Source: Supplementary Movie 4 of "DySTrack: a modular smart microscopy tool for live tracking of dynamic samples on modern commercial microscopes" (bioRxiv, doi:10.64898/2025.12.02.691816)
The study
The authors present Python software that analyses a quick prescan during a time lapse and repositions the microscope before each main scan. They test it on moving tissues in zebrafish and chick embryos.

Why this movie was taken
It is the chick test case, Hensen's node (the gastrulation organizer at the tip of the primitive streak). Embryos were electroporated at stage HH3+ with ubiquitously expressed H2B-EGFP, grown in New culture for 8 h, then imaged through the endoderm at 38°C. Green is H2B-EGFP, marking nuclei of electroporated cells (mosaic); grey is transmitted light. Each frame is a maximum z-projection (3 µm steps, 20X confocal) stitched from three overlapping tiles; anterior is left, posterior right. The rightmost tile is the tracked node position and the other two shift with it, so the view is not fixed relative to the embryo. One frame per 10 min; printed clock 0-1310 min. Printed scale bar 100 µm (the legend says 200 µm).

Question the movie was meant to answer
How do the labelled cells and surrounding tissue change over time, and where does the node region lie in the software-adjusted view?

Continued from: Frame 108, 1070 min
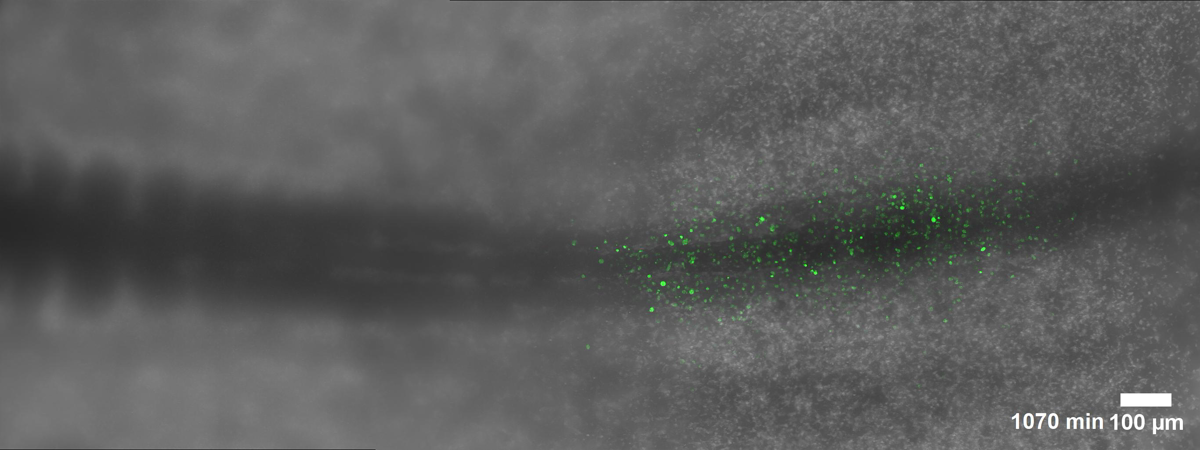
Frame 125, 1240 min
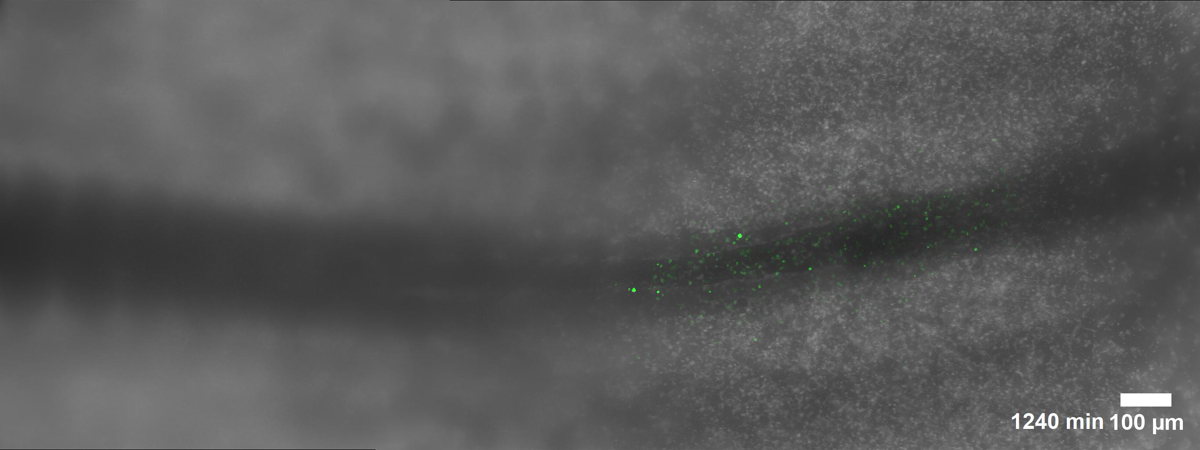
Axis extension continues but slowly. In true stage position (Movie 5) the node still retreats by about 100-125 µm, or 0.6-0.7 µm/min, a quarter of its earlier pace. The somite clefts, almost fixed on the stage, advance roughly 130 µm in the tracked view, about 1.5 µm/min at first and well under 1 µm/min after about 1130 min, although blur makes this approximate. The foremost bright H2B-EGFP nuclei advance only about 45-55 µm in the view and nuclei at the node cluster about 15-20 µm, so both travel back with the node, and most of the remaining stretch lies between them and the somites. Elongation may be waning normally, or the embryo may be declining after long culture and imaging. No new cleft is visible, but the somite region is too blurred to show that segmentation has stopped.

Most labelled nuclei dim rather than disappear: many faint ones still line the dark axis, even where the surrounding tissue stays sharp. Part of the steep initial drop follows a brief, sharper moment at 1070 min, so focus contributes; bleaching, reporter dilution or some cell loss could add to it. The cluster remains well inside its tracked tile. Behind it the dark tissue remains broad, consistent with, but not proof of, a forming tail bud.

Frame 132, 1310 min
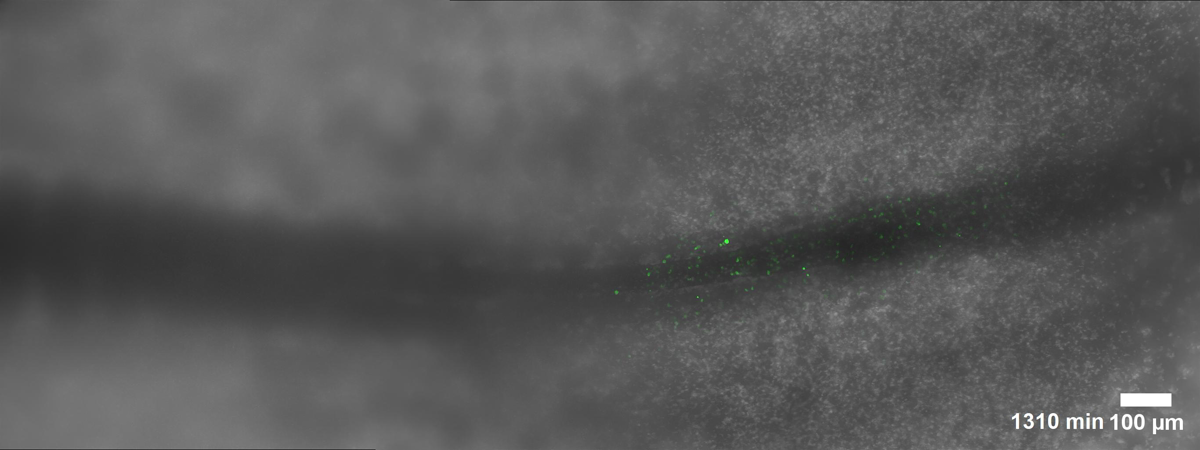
Axis extension has essentially stalled by the end of the movie. The foremost H2B-EGFP nucleus drifts forward in the tracked view by about 35 µm, a bright flank nucleus nearer the node about 25 µm, and a nucleus at the cluster's edge roughly 30 µm. The gap between the first two widens by only about 10 µm. In true stage position (Movie 5) the view itself moves posteriorly by about 35 µm over the same time, so the labelled tissue, the node and the somites are all nearly stationary, and node regression has almost stopped. Waning elongation and declining health after long culture remain equally possible.

The labelled cells have not simply died or lost their reporter: many nuclei around the axis brighten at 1290 min and dim again within 10 min, so much of their faintness is loss of detection. Bleaching could still contribute.

The node cluster remains well inside its tracked tile, beside the dark axis that continues posteriorly as a broad band. A tail bud is plausible there but unproven, and blur still hides any new somites.

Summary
The organizer (Hensen's node) normally retreats while convergence, extension and cell addition build the axis ahead of it. For the first 50-60 min the node stays put while anterior tissue moves forward at about 1.5 µm/min. It then retreats, at 2 µm/min by 160 min and about 2.5-3 µm/min until 660 min, while anterior tissue advances more slowly, at about 1 µm/min or less. The labelled population lengthens and narrows together, consistent with convergent extension. A probable head fold appears near 400 min. Paired clefts, probably between the first somites, open from about 410-490 min, reach four or five per side by 660 min, and fainter ones follow. Dark ridges, probably neural folds, then approach each other. By 900 min, stretch lies mainly just ahead of the node. Regression slows to about 1.3 µm/min (900-1070 min), then 0.6, and is nearly stalled by 1310 min. Anterior tissue blurs from about 770 min, so fading nuclei do not show cell death. Distances use the printed scale.

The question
Largely answered. H2B-EGFP cells change from a broad scatter (0 min) to an elongated stream (210 and 350 min), then a narrow axial population behind the somites (900 min), as surrounding tissue extends and narrows. The probable node is the dark thickening under the dense labelled cells, which stays in the rightmost, tracked tile throughout and within about 100 µm of one place in it, with the streak behind. A separate dark gap at 160-350 min is overtaken by the node and is not its pit. In the companion movie at true stage position (Movie 5), the view follows the node back by about 2.4 mm while the somites hardly move. Most lengthening after about 100 min is therefore true node retreat. Germ layers and individual lineages are not resolved.

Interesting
1. Labelled cells form two rows beside a sparse midline (490-900 min). Notochord or floor-plate precursors may have escaped electroporation, or midline cells may lie too deep to detect. The pattern is clear, its identity uncertain. Sectioning with brachyury, SOX2 and TBX6 staining, plus targeted node electroporation, would test this.

2. Cells near the node move back with it, then slow and are left behind, so stretch concentrates between the node and the nearly stationary somites. This could reflect cell addition, intercalation or tissue expansion near the node. I am confident of the pattern, not its cause. Dense nuclear tracking in stage coordinates with division counts and local ablation could separate these.

3. Lengthening starts at the front: anterior tissue moves forward about an hour before the node clearly retreats. Anterior mesendoderm leaving the node, known to precede regression in chick (PMC13192143), may drive this, but epiblast spreading could too. Confidence in the order is good, in the cause low. Labelling node-derived mesendoderm and epiblast separately in new embryos would test it.

